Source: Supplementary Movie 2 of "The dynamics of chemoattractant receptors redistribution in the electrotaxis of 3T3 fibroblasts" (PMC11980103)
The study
The authors expose mouse 3T3 fibroblasts to a direct current electric field in a custom chamber under a microscope, and compare the timing of cell movement with the distribution of fluorescently tagged membrane receptors.

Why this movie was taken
It shows the shape and position of a cell over time in the field. The cells stably express GFP in the cytoplasm (no receptor is labelled here) and are imaged by fluorescence microscopy every 30 s. A 3 V/cm field is applied at 0 min with the cathode (−) on the right; at 60 min its polarity is reversed. The + and − signs mark the electrode sides. Each frame overlays two images of the same cell: red is the reference image, taken when the field was applied (0 min) or reversed (60 min); green is the current image. Yellow is overlap, green alone is area occupied only now, red alone is area occupied only at the reference time. The red and green clocks give the two times (h:min:s). Playback 15 fps; scale bar 50 µm.

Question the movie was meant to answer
How, and how soon, do the cell's outline and position change, if at all, after the field is applied and after its polarity is switched?

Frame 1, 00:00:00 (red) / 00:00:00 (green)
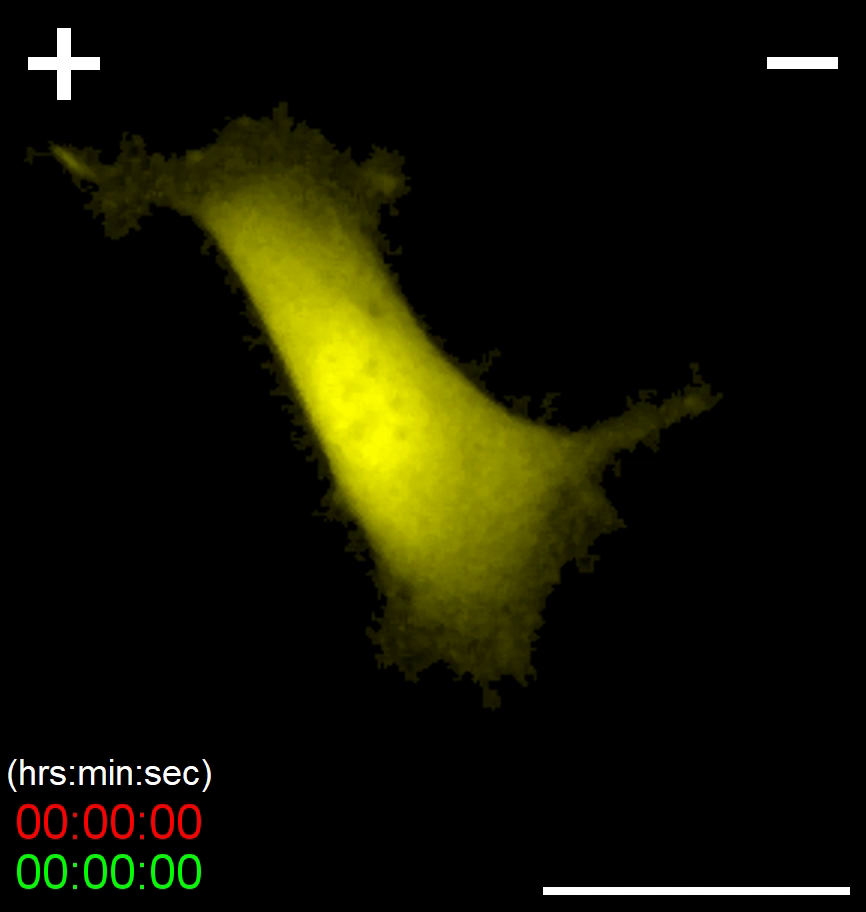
This is a single mouse 3T3 fibroblast, a crawling connective-tissue cell. Such cells normally move by polymerising actin into thin lamellipodia, gripping the substrate through integrin adhesions, and pulling up the rear with myosin contraction; without a cue, protrusions compete and direction wanders. The experiment imposes a cue: a 3 V/cm field, or about 0.3 mV per µm along the cell. In other work, such fields redistribute charged membrane proteins by electrophoresis and electroosmosis and bias PI3K, Rho-family GTPase and calcium signalling, often steering fibroblasts toward the cathode. Cytoplasmic GFP shows only cell shape and, roughly, thickness, so those steps are not visible here.

At field onset, the cell is already spread and elongated, more than 100 µm from end to end, oblique to the field axis. Its thick central body, where GFP is brightest, probably contains the nucleus; the small dim spots there may be nucleoli or vesicles that exclude GFP. Thin, dim lamellae fan out at both ends, a slender process reaches cathodeward and a thin tail extends anodeward. The smooth concave flank between them suggests contractile tension between adhered ends. The cell therefore has several potential fronts and no clear commitment to either electrode. Current and reference images are identical, providing the baseline for later change.

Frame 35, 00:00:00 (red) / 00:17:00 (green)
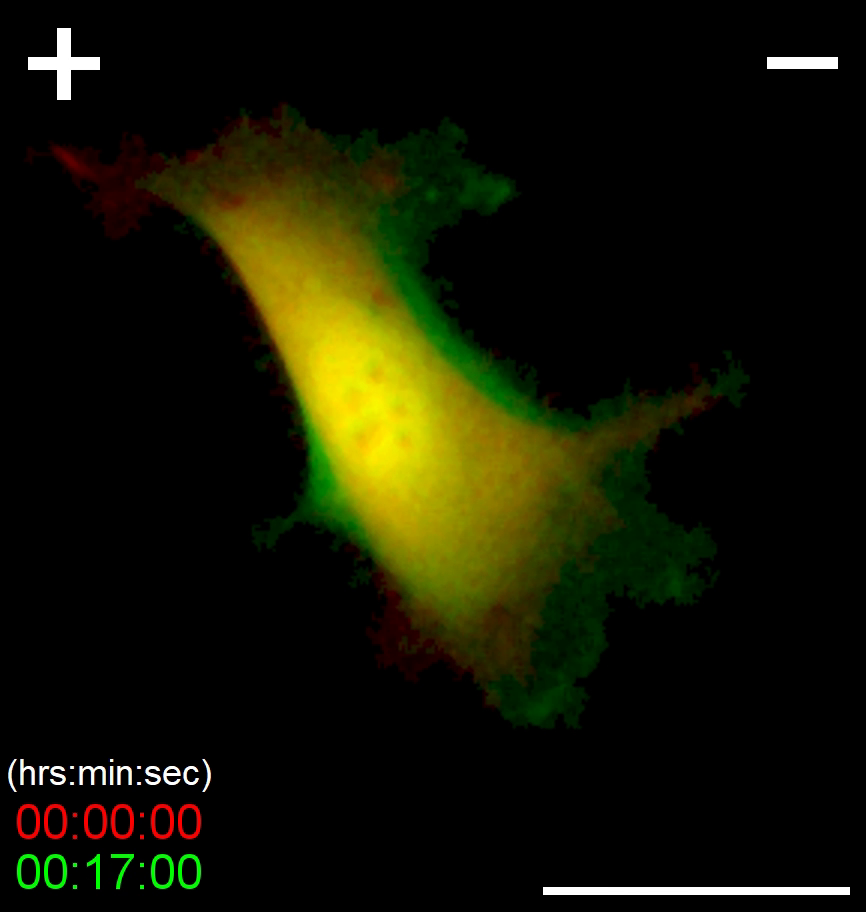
The fibroblast is polarising toward the cathode by biasing where it protrudes, before its body moves. At 3 min small extensions still appear on several sides, including the anodal end. From about 4–5 min sustained growth favours the cathode-facing edges of both lamellae: new area on that side is twice that on the anodal side by 4 min and about seven times by 11 min. By 17 min these thin sheets have gained roughly 15–20 µm. Two separated edges advancing the same way suggest a cue sensed locally along the cell, probably driving Rac- and Arp2/3-dependent actin assembly. The slender cathodal process shoots out about 17 µm by 11 min, then loses most of that by 13 min and ends only slightly longer. It probably failed to form lasting adhesions, so it did not become the main front.

Meanwhile the anodal tail withdraws, largely within the first 10 min, probably as adhesions release under myosin tension. The concave flank creeps about 5 µm cathodeward, consistent with pull from the new lamellae, yet the presumed nuclear region barely shifts. Polarity is incomplete: a bulge with a fine process grows from the anodal flank after about 8 min. Without a pre-field record, some of this could be spontaneous; reversal will test it.

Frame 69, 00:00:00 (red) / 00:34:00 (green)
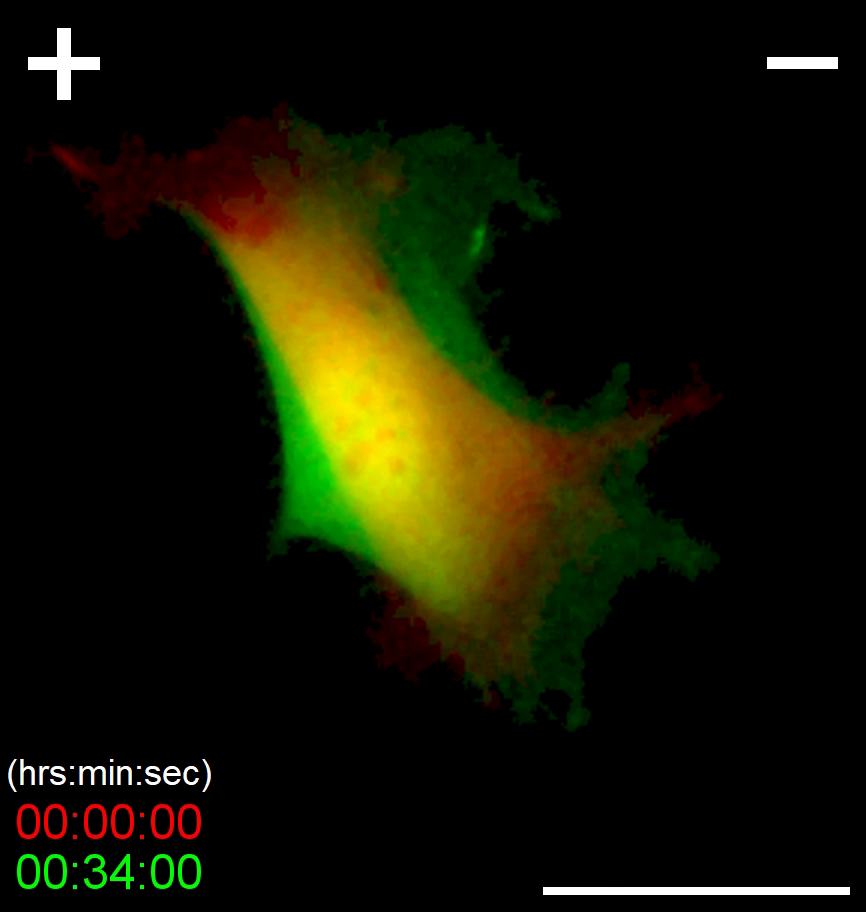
The fibroblast is now reorganising its ends unequally, and its polarity remains incomplete. At the upper end, the cathodal lamella keeps spreading and fills part of the concave flank, advancing roughly 8 µm there, while the anodal side of the same end withdraws, mostly after about 28 min. Growth thus precedes the main retraction, suggesting that rear adhesions release late, probably under myosin tension. A bright fold within the new lamella from about 28 min may be a ruffle, where a poorly attached edge folds back.

The lower cathodal lamella has stalled: it remakes its lobes with little net gain, while the slender process shortens, so neither becomes a dominant front. The anodal bulge broadens into a thick flank as its fine process shortens. GFP brightens there and dims in the cathodal lower body, so cytoplasmic volume has probably shifted anodeward, against the leading edges. The presumed nuclear spots shift only a few µm, mainly along the cell's axis. Protrusion is still not whole-cell translocation.

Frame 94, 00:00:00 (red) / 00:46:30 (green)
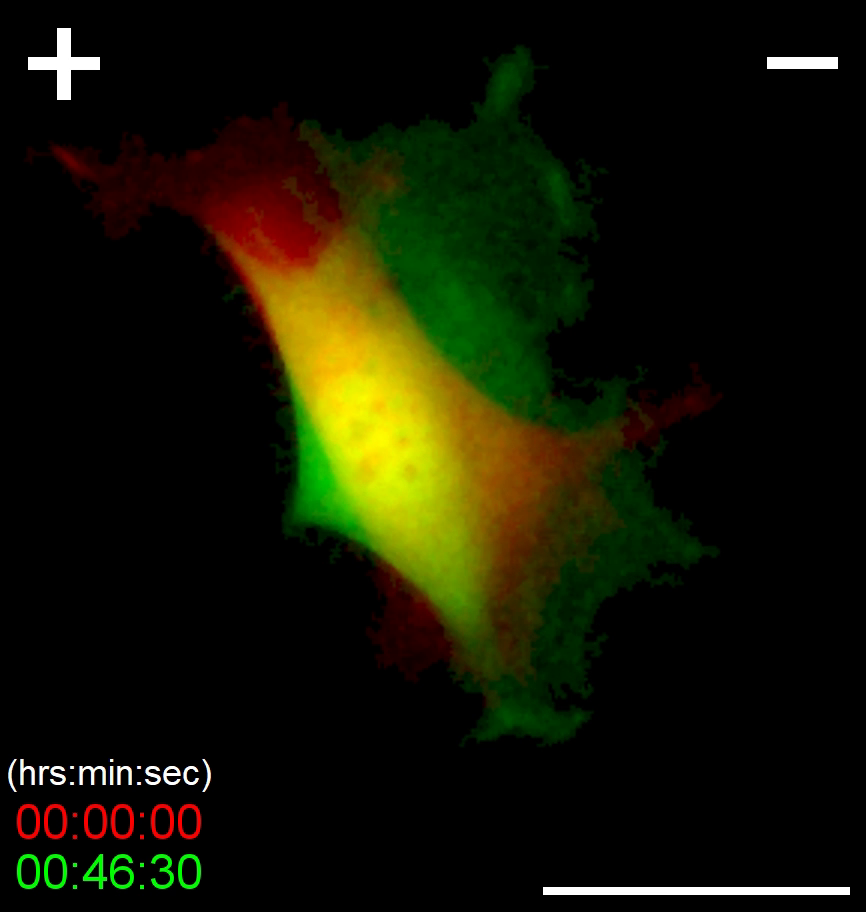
The fibroblast now has a dominant front at its upper end, and its rear is beginning to follow. The upper cathodal lamella advances another 10–17 µm in 12 min, first at its outer edge and then, mostly after about 42 min, into the concave flank between the two fronts. Bright ridges, probably ruffles, come and go along its margin. GFP brightens at its base, so thicker cytoplasm is filling in behind the thin edge.

The anodal side of this upper end withdraws by roughly 15 µm, faster after about 40 min, and the thick anodal flank narrows by a few µm. The earlier anodeward shift of cytoplasm was therefore transient. Probable nuclear spots move only about 2 µm cathodeward, so the body still lags; myosin contraction probably drives this late rear retraction.

Steering remains imprecise: the upper end sends a process across the field axis, and the lower end forms a new lobe at its tip while its cathodal edge stays stalled.

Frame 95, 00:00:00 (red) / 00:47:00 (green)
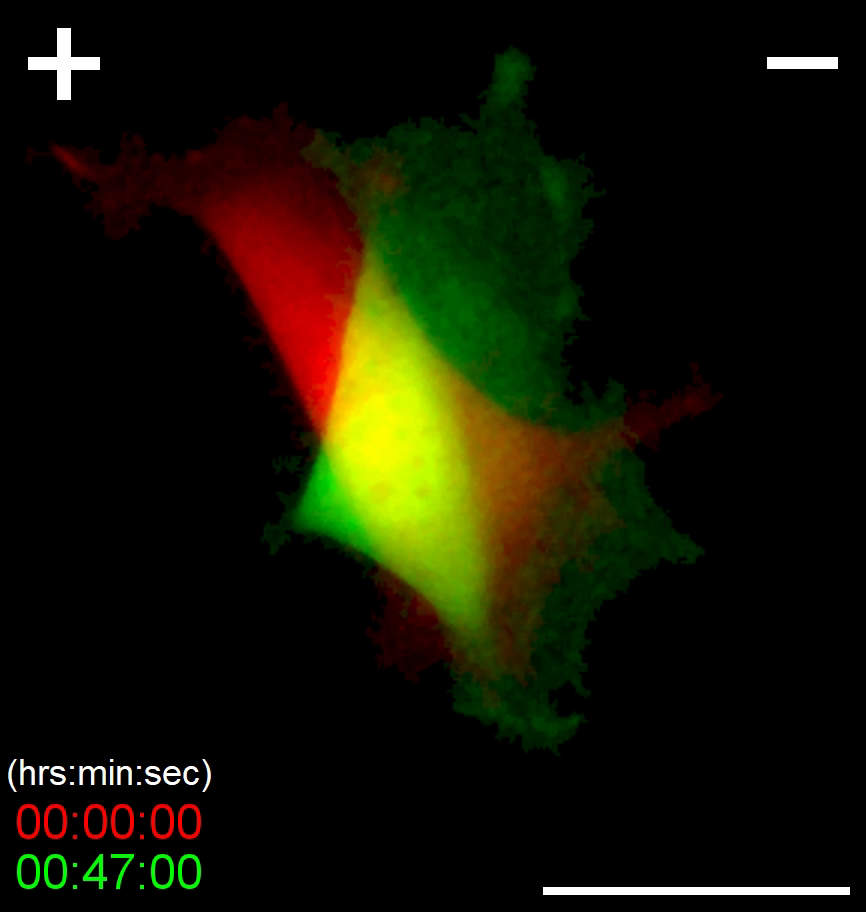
The fibroblast's upper rear has just let go. Within one 30 s interval the anodal side of the upper end snaps about 10–18 µm toward the cathode, after the slower retraction of the preceding minutes. That is far too fast for actin growth or ordinary adhesion turnover. It looks like elastic recoil: strained adhesions probably failed together and released tension stored by myosin and by the advancing front. The leading edges changed only slightly, so the rear moved on its own rather than with a surge in protrusion.

The anodal flank's tip barely moves, and the new edge runs almost straight from it to the upper end, so that corner probably remains anchored and holds tension. GFP brightens in the body, consistent with cytoplasm crowding into a shorter, thicker cell. The probable nuclear spots shift about 4 µm, cathodeward and toward the lower end, more than in the previous 12 min. The body, which had lagged, is now partly following the front.

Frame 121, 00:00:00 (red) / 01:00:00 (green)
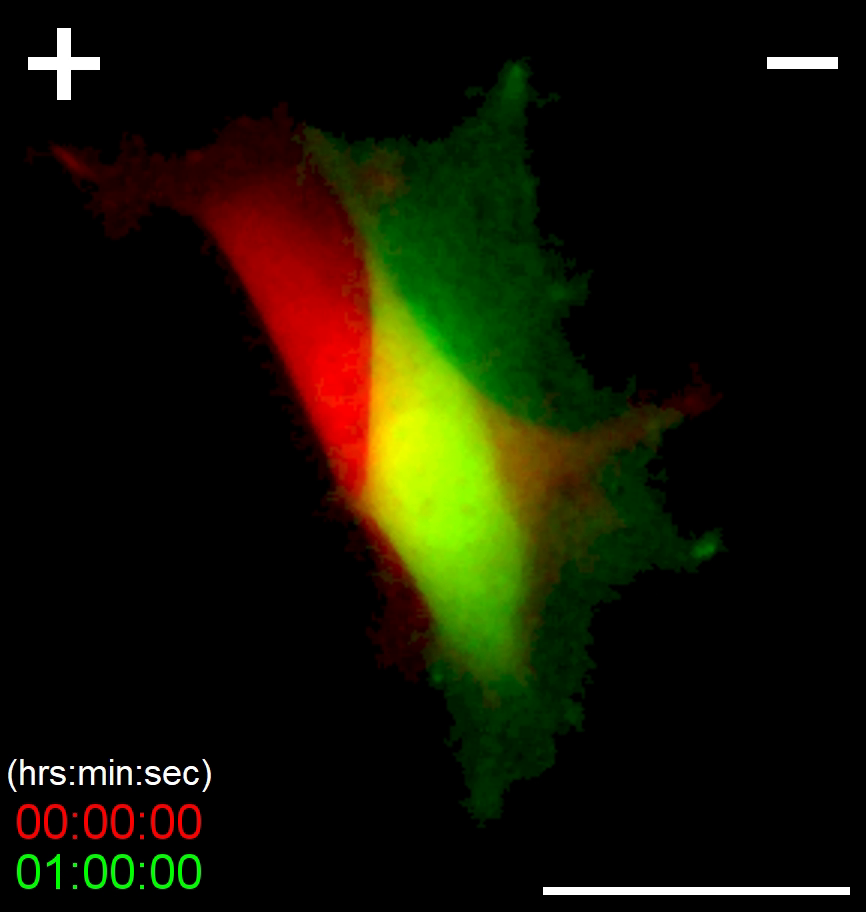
The fibroblast's body is now translocating, first in the wake of the snap and then as its last anodal anchor begins to give way. The probable nuclear spots move about 7 µm cathodeward, but some 4.5 µm of this comes by 51 min, while the anodal corner's tip has hardly moved. This looks like viscous settling of a body already freed by the upper rear's release, with the cell edge above the corner sliding forward and drawing the tip into a point.

After a pause, the corner itself retracts about 10 µm from 53.5 min, some 6 µm of it by 55 min and the rest mostly after 57 min. It trails a thin strand, probably a retraction fibre, that is gone by 60 min, so this anchor seems to peel rather than snap. The spots gain only about 3 µm during this time. Rear adhesion probably still restrains the body, but the upper anchor mattered more than the corner.

The fronts do not advance together. The outer part of the upper lamella withdraws about 8 µm after 51 min while the concave flank keeps filling, so that end's dominance was temporary. The slender cathodal process regrows to its original reach by 54–57 min, then shortens, and the lower tip grows about 12 µm across the field axis. After one hour the cell has clearly moved cathodeward, with competing protrusions still active.

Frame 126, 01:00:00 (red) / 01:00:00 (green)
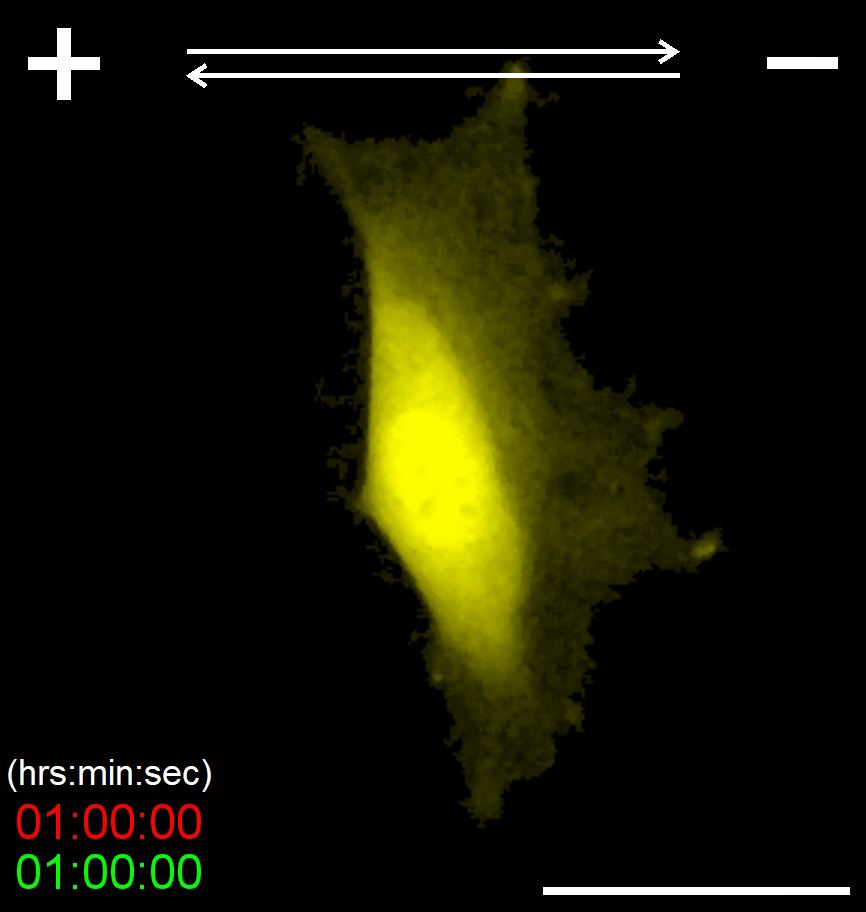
The fibroblast itself has not changed: the clock is still at 60 min, and the reference has simply been reset to this same moment as the field is reversed. The apparent disappearance of the old rear is therefore not a retraction.

What matters is the state in which the cell meets the new cue. It is now polarised, unlike at field onset. Thin lamellae with several small processes line the side facing the original cathode, while the thick body sits against a smooth, nearly straight rear that is probably held under actomyosin tension between the remaining upper and lower anchors. Reversal turns that rear into the cathode-facing side.

The test is thus harder than the first. If the field steers the cell, protrusion should arise from a contractile edge and the established front should withdraw. If the earlier movement was spontaneous or now sustains itself, the old front should persist. Any delay could reflect the time needed to dismantle existing adhesions and actin networks as well as to sense the field.

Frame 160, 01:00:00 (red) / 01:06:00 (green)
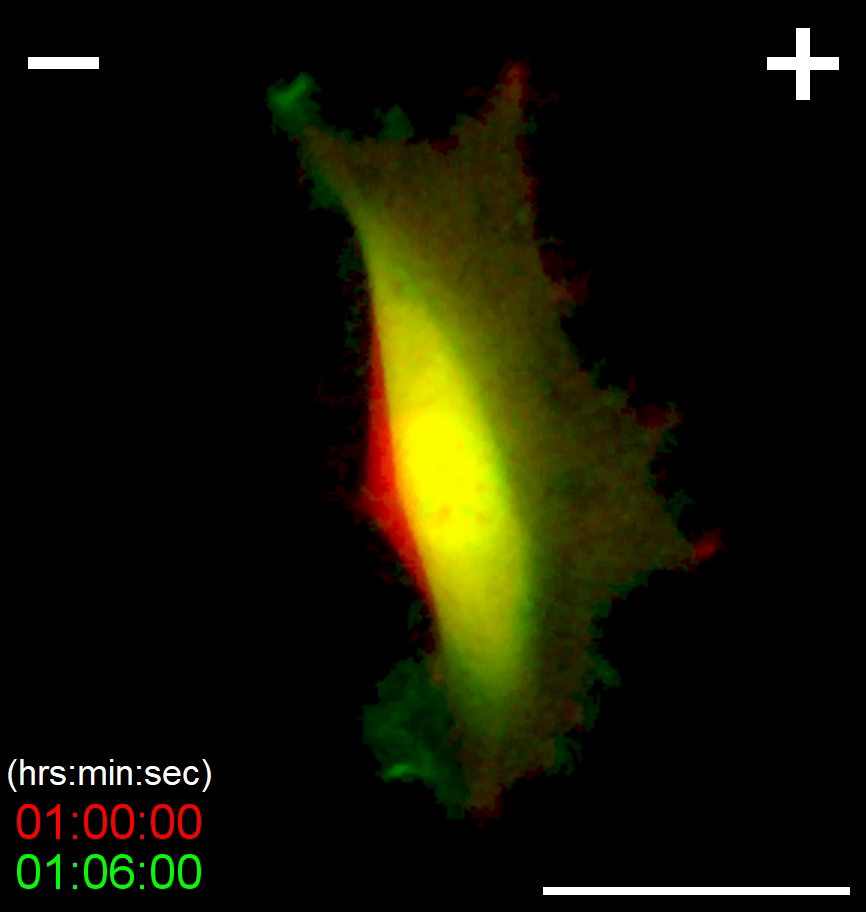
The fibroblast begins to reverse its polarity within minutes, starting new fronts at its two ends while its middle still finishes the old movement. That last movement comes first: between 60.5 and 61 min the old anodal corner springs nearly 4 µm toward the new anode in one 30 s step, flattening the point it had held and leaving thin strands, probably retraction fibres. This looks like final failure of the anchor that had been peeling before the switch; whether reversal triggered it cannot be told.

At the lower end, small lobes appear on both sides by 3 min after the switch. By 6 min the one facing the new cathode has grown into a sheet about 12 µm wide, while its opposite has mostly withdrawn. The upper corner also sends a process roughly 8 µm beyond its old tip. Bright patches at both new margins are probably ruffles, consistent with renewed actin assembly.

After the spring the middle drifts only another 1–2 µm toward the new anode, and the probable nuclear spots follow by about 2–3 µm. Stored tension probably carries this on while the ends already protrude the other way. The old front's fine processes shorten, but its broad lamella persists. Selective growth on the new cathode side favours field steering over spontaneous persistence, though one cell cannot exclude chance.

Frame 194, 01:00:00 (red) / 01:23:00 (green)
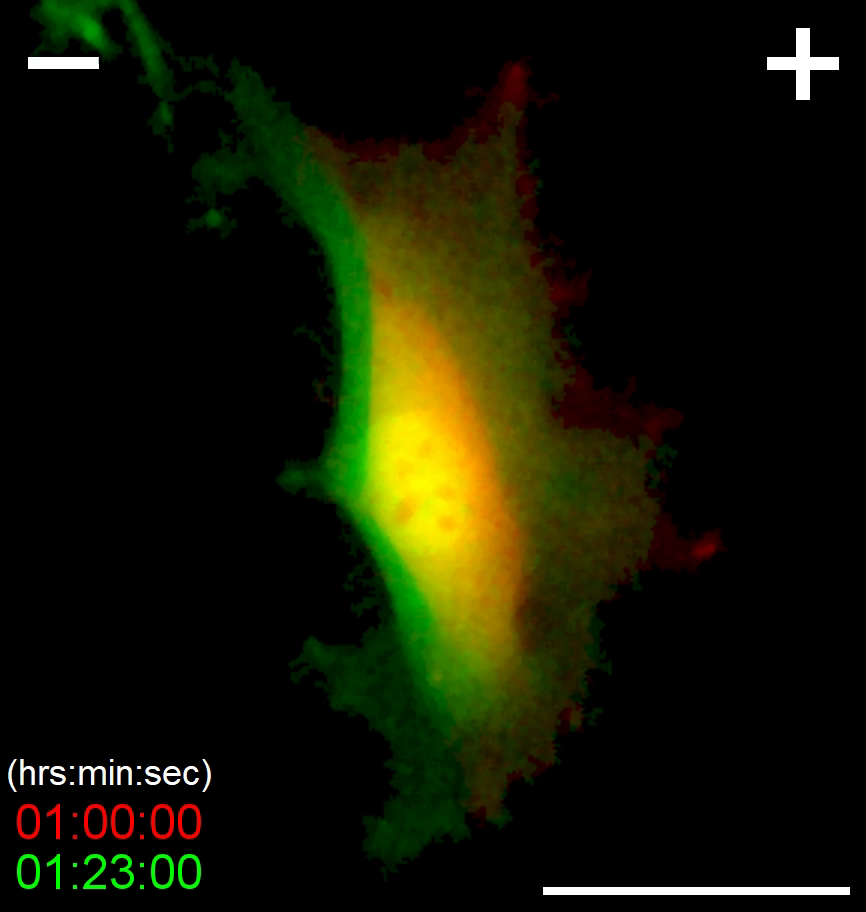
The fibroblast is now carrying its body toward the new cathode, turning its former rear into a broad advancing side. That rear stops retracting by about 9 min after the switch, regains its 60 min position by about 14 min, and is some 5 µm beyond it by 23 min. The probable nuclear spots follow by about 5 µm, much sooner than under the first field. Perhaps the body, already freed from old anchors and close to this edge, meets less resistance.

The upper process widens into a lobed lamella, the lower sheet spreads another 10 µm or so, and the old anchor corner sends out a short process. Smooth, concave edges between these sites suggest tension pulling thick cytoplasm forward.

The old front withdraws unevenly, by up to about 10 µm and mainly after 14 min, so protrusion again precedes retraction. A process, probably a neighbour's, comes into view at 14 min and appears joined to the upper front by a short bridge until the bridge thins and parts at about 20 min; fine threads link them again at 23 min. The display seems to show only what is continuous with this cell, so the neighbour may have been there earlier. Contact could influence that end, but this contact follows the reversal of protrusion.

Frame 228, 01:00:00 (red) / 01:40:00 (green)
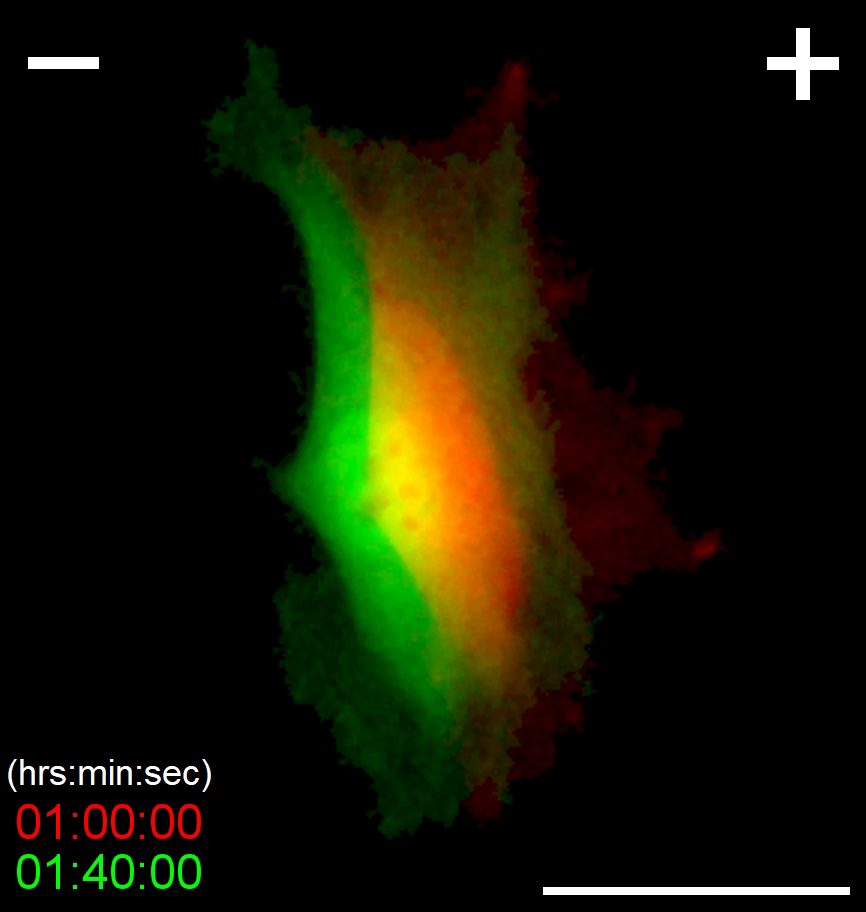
The fibroblast completes most of its reversal in this interval, as the old front collapses into a rear. The middle of that front withdraws about 16 µm toward the new cathode, gradually from about 86 min and then much faster after 97 min. The acceleration suggests adhesions releasing under myosin tension; the upper trailing lamella still holds.

The probable nuclear spots had already moved steadily, gaining about 6 µm. Rear release therefore did not gate the body here as the upper rear's snap seemed to under the first field. Perhaps this thin, broad lamella resists less than that strained rear did.

At the new front, the lower lamella fills the concave gap beside it by up to about 18 µm, while its tip pulls in about 7 µm. Thick cytoplasm fills the middle corner and the edge above it advances about 4 µm. The upper process loses its side lobe and narrows, then re-spreads from about 94 min. No link to the probable neighbour is seen after 83 min, so contact is unlikely to sustain this polarity, although an unattached neighbour would probably not be displayed.

